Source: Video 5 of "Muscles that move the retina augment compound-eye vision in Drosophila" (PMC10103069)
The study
The lenses of a fly's compound eye are fixed to the head. The authors ask whether the retina beneath them can move, using optical tracking in tethered Drosophila, with visual stimuli, electrophysiology and behaviour.

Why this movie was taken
It belongs to the tests with panoramic visual motion. A pin-tethered, non-flying (quiescent) fly, head glued to thorax, sits inside a panoramic LED display; no genotype is given. Each eye is imaged under near-infrared light the fly cannot see. The bright spot is the deep pseudopupil, a virtual image of photoreceptors used to read out retinal position. Top left and right: enlarged views with the tracked position as a dot (blue, right eye; orange, left eye). Top centre: the stimulus, a blank grey field or a vertical grating, with small eye images below. Bottom: position traces for left (orange) and right (blue) eye with a vertical line, probably the current time. Scale bars about 5° and 1 s. Playback 4x; no clock is printed.

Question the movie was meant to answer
Does pseudopupil position in each eye change when the panorama moves, and if so in what direction and with what time course?

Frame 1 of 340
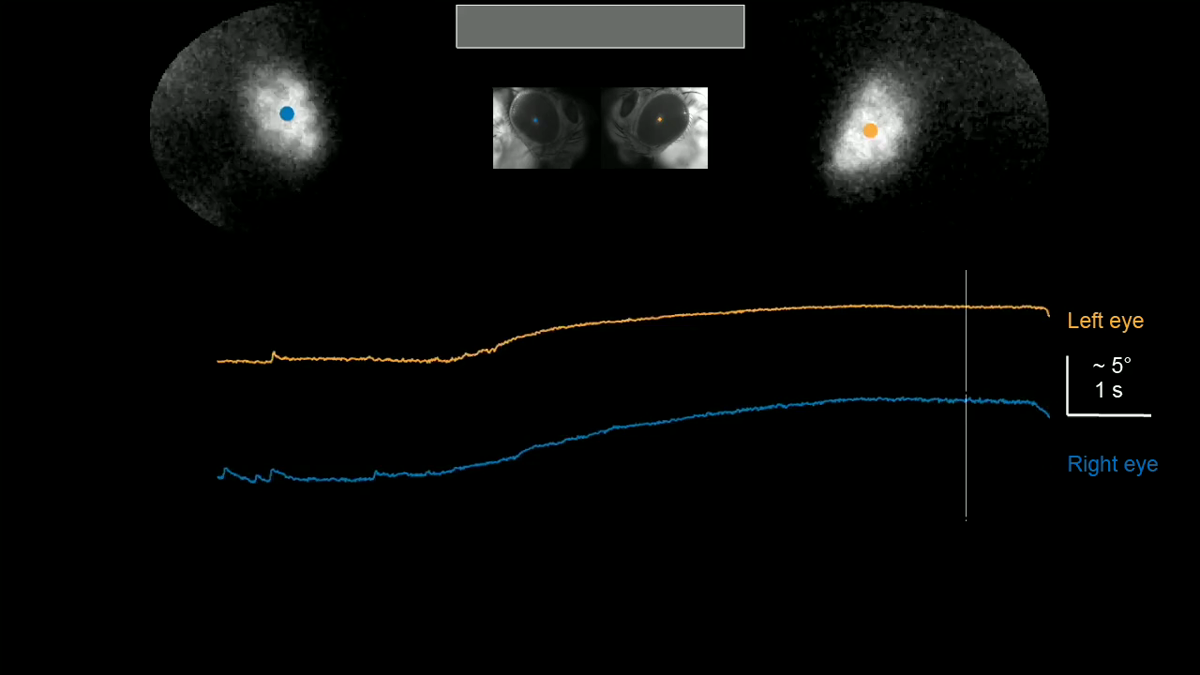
The fly's compound eye has hundreds of ommatidia, each with a rigid lens above eight photoreceptors whose light-sensing rhabdomeres lie near the focal plane. The lenses cannot turn without the head, but small muscles attached to the retina, described in flies [PMC4126468], could slide the photoreceptors beneath them. Because each lens inverts the image [PMC5584993], a photoreceptor sliding one way swings its line of sight the other way. The deep pseudopupil combines rhabdomere images from neighbouring ommatidia, so its displacement against a fixed head reports retinal displacement. The experiment asks whether panoramic motion, probably detected by direction-selective T4/T5 circuits, drives such movements, as an image-stabilising reflex would.

The panorama is now blank grey, giving the fly no pattern motion to follow, and both retinas are nearly still: the traces are flat at the time line. This is a held position, not necessarily a neutral one. Earlier, both retinas sat at another level with small, brief jumps, then glided together for about five seconds, by about 4.5° in the left eye and 6.5° in the right, and stopped. A smooth shared glide ending in a hold could be a response to earlier motion, a slow change in muscle tone or a recovery; the stimulus at that time is not shown. Just beyond the line both traces bend downward together, so a coordinated shift is probably about a second away.

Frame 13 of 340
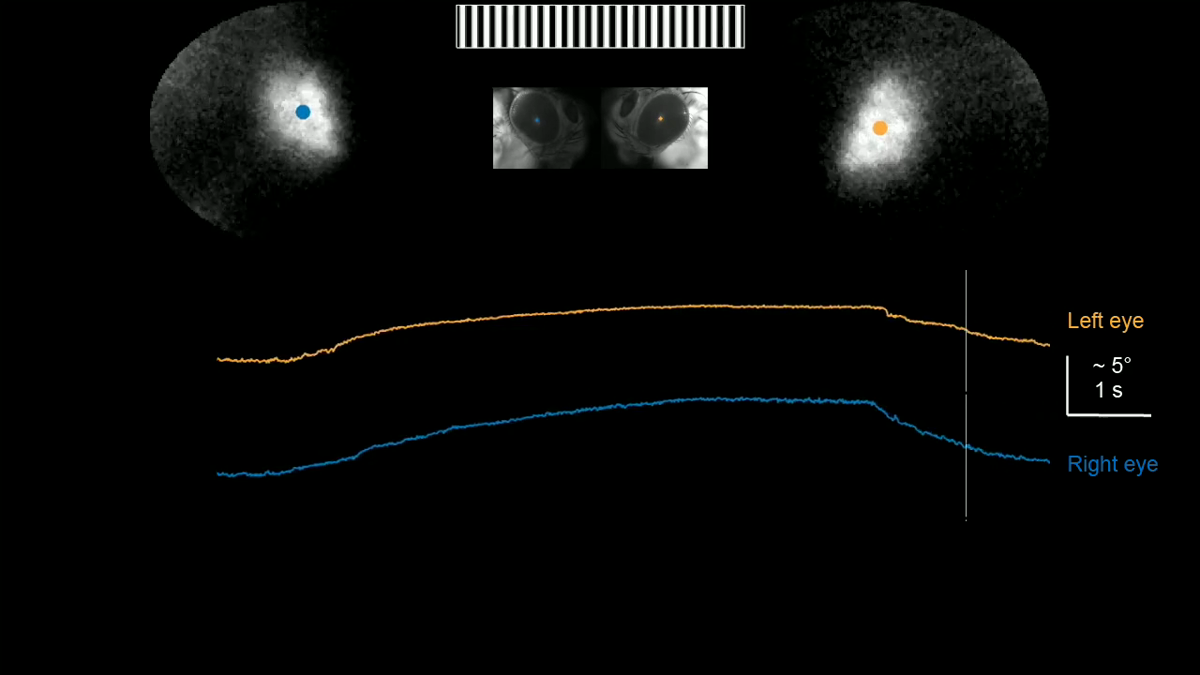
The fly's two retinas now move together as the panorama starts to drift. A vertical grating has replaced the blank field, its stripes advancing about one cycle per second, and within about half a second both retinas leave their plateau. Both pseudopupils shift toward the fly's left side: the right eye's toward the head midline, the left eye's away from it. This is a yaw-like, conjugate movement rather than convergence.

The stripes are drawn moving opposite to the pseudopupils. If the panorama is laid out like the eye images, as seen from in front (a companion recording with one-sided motion moves only the eye on the grating's side), the stripes drift toward the fly's right. Since each lens inverts the image, photoreceptors sliding left swing their lines of sight right, so gaze goes with the stripes, as an image-following reflex would.

Over roughly a second the right eye moves about 4° and the left about 2°. The left eye begins with a small quick step, then both glide, the right slowing as it goes. Probably motion circuits change drive to the retinal muscles on both sides, with elastic tissue shaping the slowing. A response to pattern onset remains possible; a reversal of motion would help separate them.

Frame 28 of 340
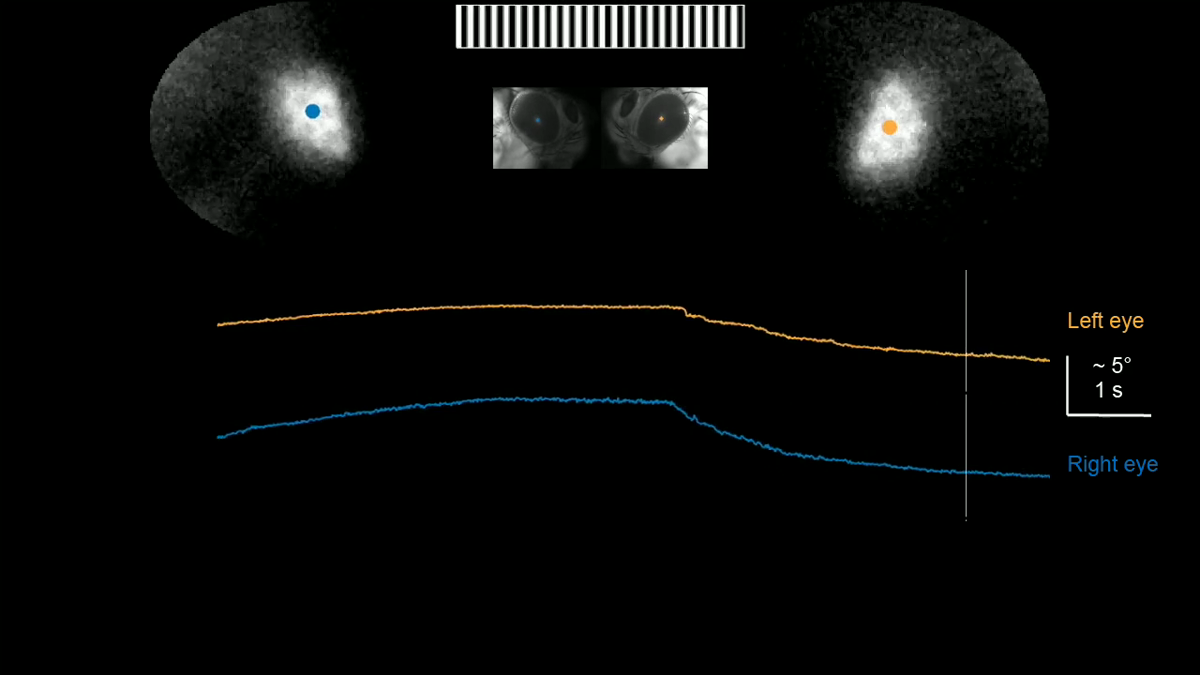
Both retinas keep sliding toward the fly's left, but they are slowing toward a new held position while the stripes still drift toward the fly's right. Over about 2.4 s each pseudopupil gains roughly 2°, reaching about 4° (left) and 6° (right) from the plateau. The eyes now move nearly equally, so the mismatch arose mostly in the first second.

The right retina has slowed from several degrees per second to about 0.3° per second while the stripe speed is unchanged. Lines of sight therefore no longer keep pace with the pattern and image slip must be rising again. Sustained muscle pull may be approaching balance with elastic tissue, or the motion signal may be adapting. No fast return stroke interrupts the glide, so a repeating slow-and-reset cycle is not evident yet.

Both retinas are now close to where they sat before the earlier glide. That fits the glide having been a similar movement in the opposite direction, perhaps to an earlier stimulus, although recovery is not excluded. The persistent shift makes a brief startle at grating onset less likely.

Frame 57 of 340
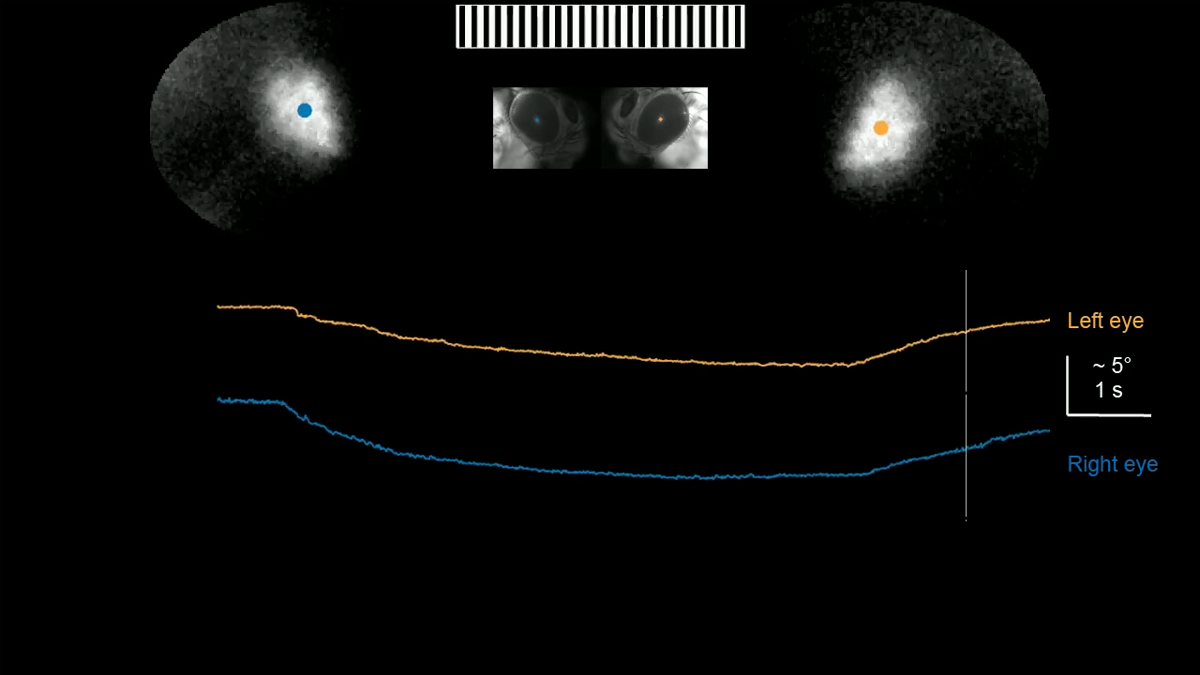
The fly's retinas now reverse together, toward the fly's right, because the new grating bout drifts the other way, toward the fly's left. Lines of sight again swing with the stripes, so a fixed response to pattern onset cannot explain the movement. First, the leftward glide ran on by about half a degree and the panorama went grey. Both retinas then held their shifted positions for about two seconds with almost no return, so they do not simply spring back when pattern motion stops. Retinal muscle tone, or a stiff mechanical hold, probably keeps them there.

With the grating back, the left retina moves about 2.7° toward the midline in 1.3 s, while the right moves about 2° away from it, starting some 0.1 s later. In the leftward shift the right eye led and moved more. The midline-going eye thus leads both times, so fixed viewing geometry alone cannot explain the mismatch; muscle pull or motion drive may depend on direction.

Given the hold in grey, the rightward glide before the first bout was probably not passive recovery but perhaps another driven movement.

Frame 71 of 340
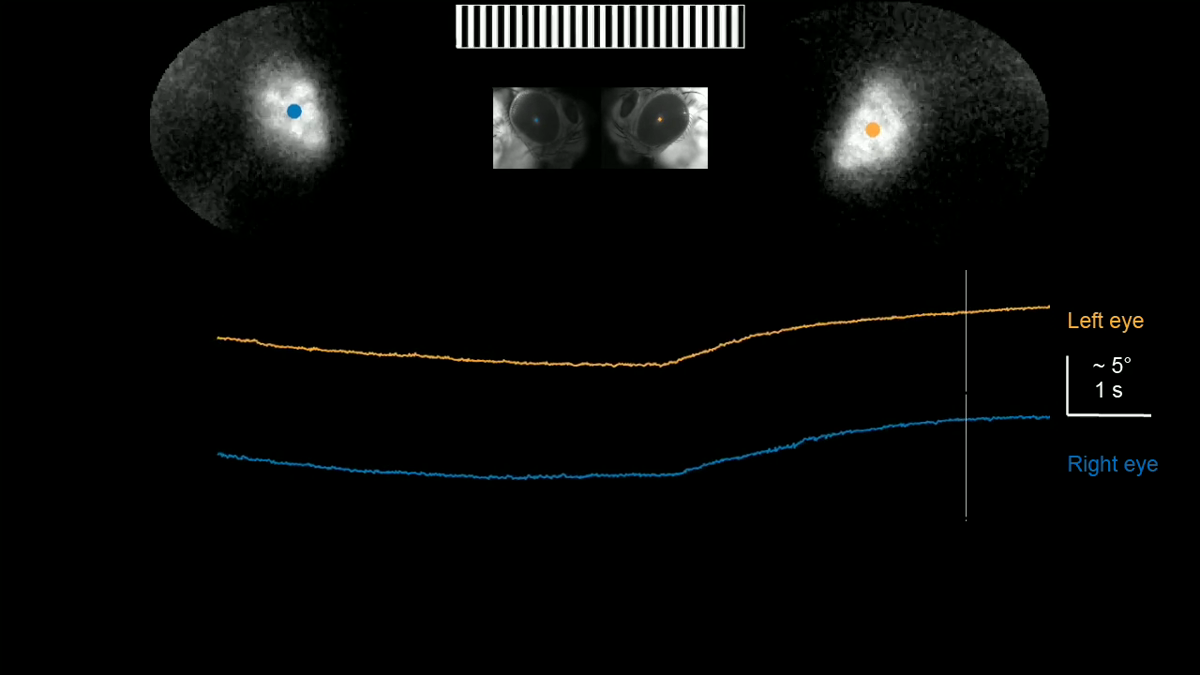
Both retinas keep sliding toward the fly's right while the grating keeps drifting at the same rate toward the fly's left, but the movement is running down, much as the leftward one did. Over about 2.2 s the left retina gains under 2° and the right about 2.5°, so the right, which started slightly later, catches up. Since the reversal each has travelled about 4.5°, so the left eye's early lead reflected timing more than final reach.

The left retina is now within about 0.5° of its original plateau and still creeping, whereas the right is levelling off about 1.6° short of its own. The retinas therefore do not simply return to one fixed rest position. Perhaps muscle pull is coming into balance with tissue elasticity, with fading motion drive as an alternative; the stimulus itself has not slowed. No quick reset stroke appears, so the response still looks like a slow, sustained following shift that leaves growing slip.

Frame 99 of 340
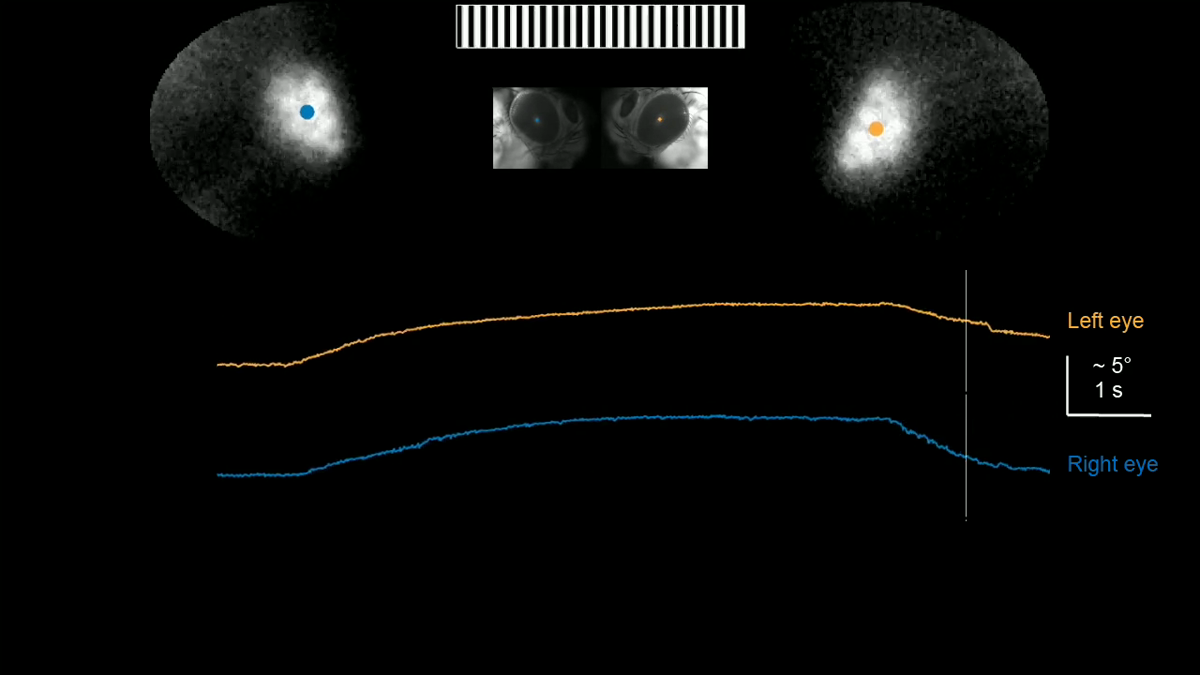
The fly's retinas now swing back toward its left as a third grating bout begins, its stripes once more drifting toward the fly's right. Successive bouts have driven the retinas left, right, then left, each time turning the lines of sight with the stripes. This makes spontaneous drift an unlikely explanation and fits direction-selective motion signals steering the retinal muscles.

First, the left retina finished its slow creep near its original plateau and stopped at about the time the grating gave way to grey, suggesting the pattern was still pulling on it. The right had already levelled off. Both then held nearly still through roughly two seconds of grey, repeating the earlier hold.

When the stripes return, both start almost together, but in 0.9 s the right retina moves about 3° toward the midline while the left moves only about 1.5° away from it. The midline-going eye outpaces its partner for the third time, here mainly by speed. Drive or muscle pull is probably stronger in that direction.

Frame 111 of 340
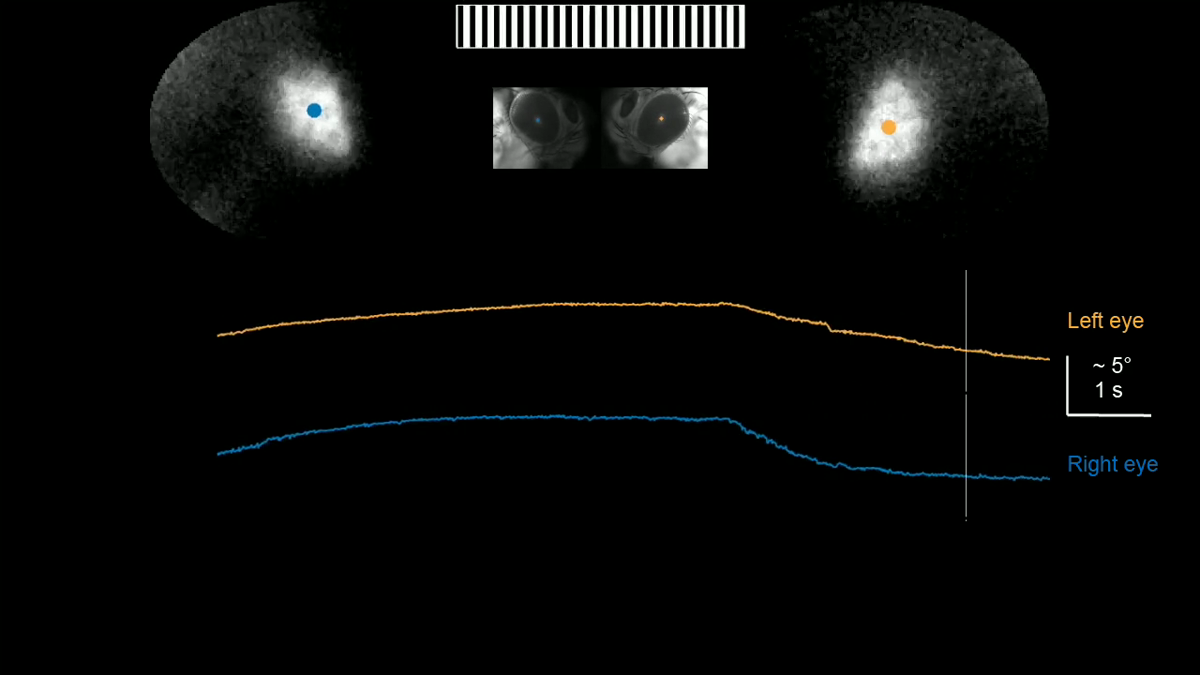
Both retinas keep moving toward the fly's left while the grating still drifts toward the fly's right, but they settle at different rates. Over about 1.9 s the right retina adds some 1.7°, half of it in the first half-second, and has nearly stopped after about 1.3 s. The left adds about 2.5° at a steadier pace, so the early laggard is catching up, with totals now near 5° and 4°.

The right is back where it held after the first leftward bout, while the left is about 1° short and still gliding. Reaching the same position again suggests a repeatable balance between muscle pull and tissue elasticity, or a mechanical limit. The left also settled later in the rightward bout, so its slow finish seems to belong to that eye rather than to a direction.

Early in the interval the left retina makes a quick step of about 0.6° that the right does not clearly share. The two eyes' muscles are therefore probably not rigidly yoked. Because the step goes with the glide, it is not a reset stroke.

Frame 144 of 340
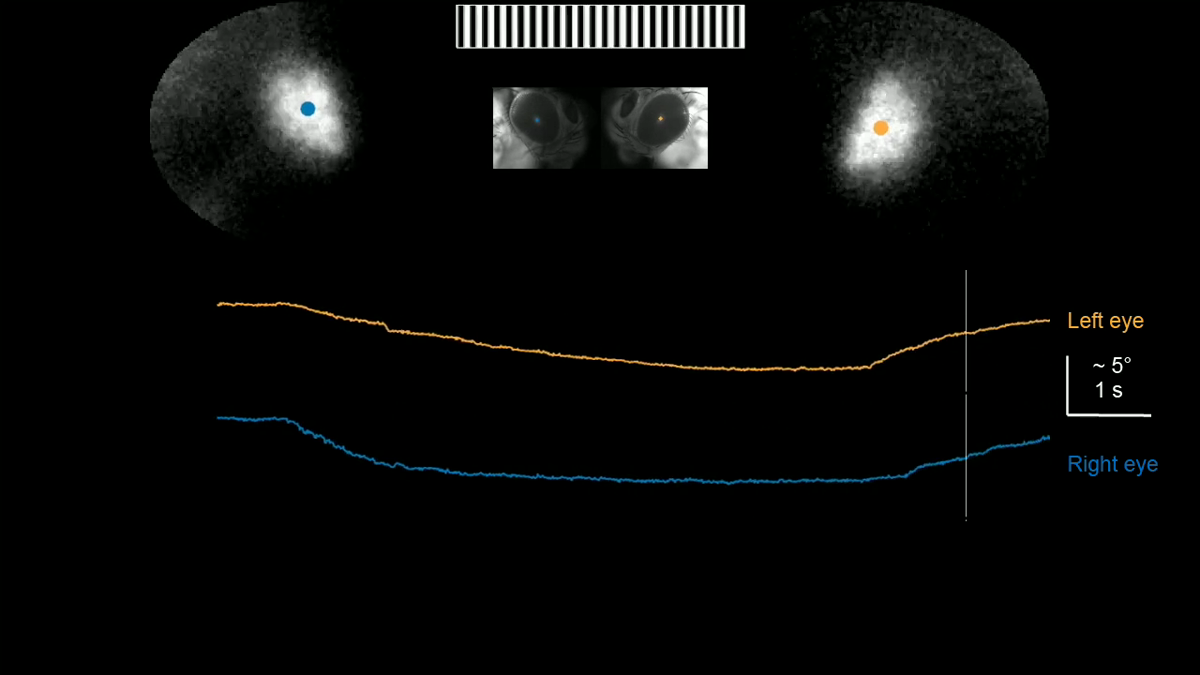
The fly's retinas have reversed again and now move toward its right as the stripes switch to drifting toward its left, so four grating bouts have driven them left, right, left, right. Before this, the left retina glided another 1.5° and stopped at about the time the grating gave way to grey, bringing its leftward total to a little over 5°, matching the right. The two eyes therefore differ in time course more than in final reach. Both then held for about two seconds of grey, again without springing back.

When the stripes return, the left retina heads toward the midline at once, gaining about 3° in 1.3 s. The right barely creeps for about 0.5 s, then speeds up, reaching about 2°. This resembles the first rightward bout, with a longer lag, and is the fourth lead by the midline-going eye. Perhaps one retinal muscle contracts briskly to pull the retina medially, while outward movement relies more on slower relaxation or a weaker antagonist. Every reversal of the eyes has matched a reversal of the stripes, with gaze going along with them, which points to direction-selective drive.

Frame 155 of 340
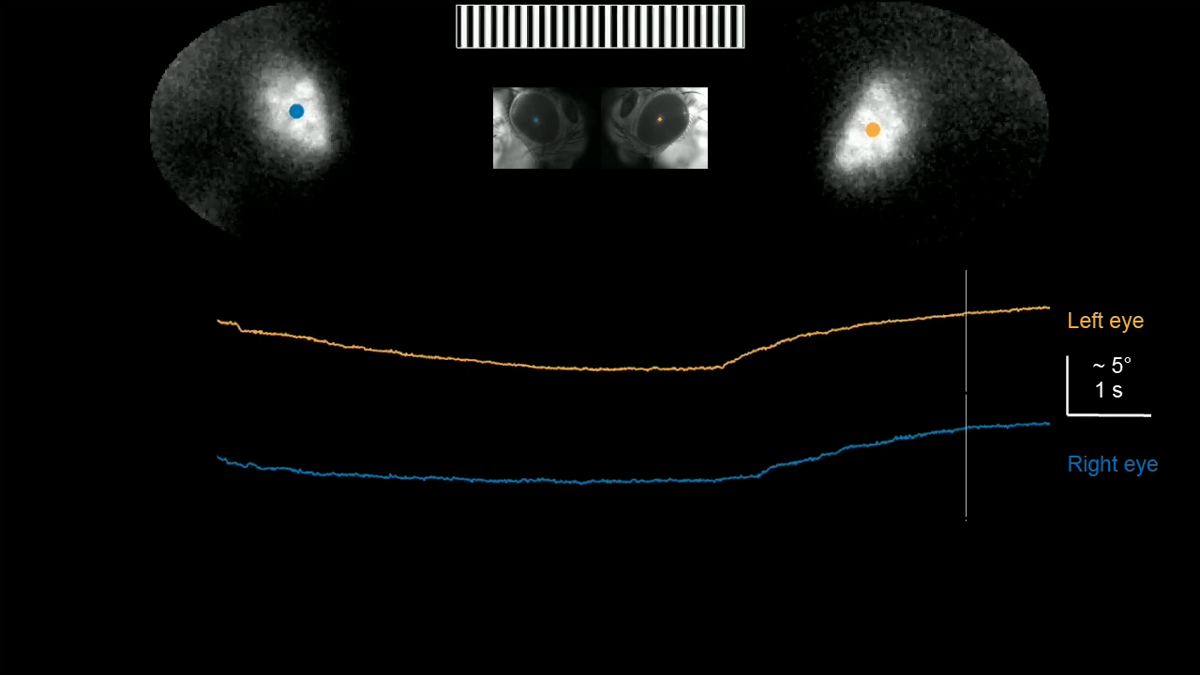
Both retinas go on sliding toward the fly's right with the grating still present, and the right eye now catches up. Over about 1.8 s the right retina gains about 2.5° away from the midline at a fairly steady pace, then begins to flatten. The left adds only about 1.7°, having slowed from more than 2° per second to about half a degree per second. Each has now travelled roughly 4.6°, so the left's early lead again altered the timing of the movement more than its extent.

Both are within about 1° of where they held after the first rightward bout, which suggests a repeatable end position, probably set by muscle pull against elastic tissue, though fading motion drive could also slow them. The early-fast midline-going eye and steadier outward-going eye mirror the last leftward bout, fitting different mechanics for the two directions, perhaps through opposing retinal muscles. No reset stroke appears.

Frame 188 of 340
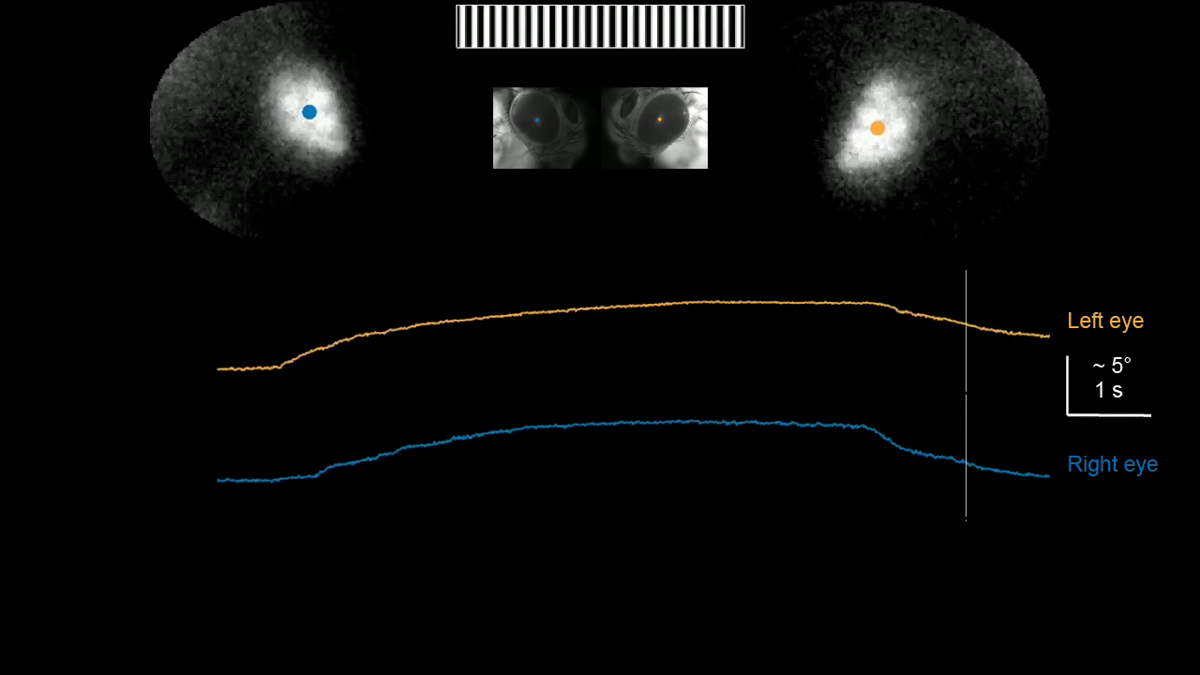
The retinas have reversed again and are sliding toward the fly's left, as the stripes again drift toward its right; five grating bouts have now driven them alternately left and right. The rightward movement finished first: the left retina crept another 1° and stopped near the switch to grey, while the right gained about 0.5° and had already flattened. Totals were about 5.5° and 5°. During roughly two seconds of grey the left held, but the right eased back perhaps 0.4°, so the hold may yield slightly.

When stripes return, the right retina moves about 3° toward the midline in just over a second, fastest in the first half-second, against about 1.7° for the left. The midline-going eye thus leads a fifth time, supporting stronger or quicker medial muscle pull. A small quick step again marks the left eye's outward glide, as in both earlier leftward bouts; perhaps a brief muscle twitch or release of the antagonist contributes. The match between stripe direction and eye direction in all five bouts supports direction-selective drive.

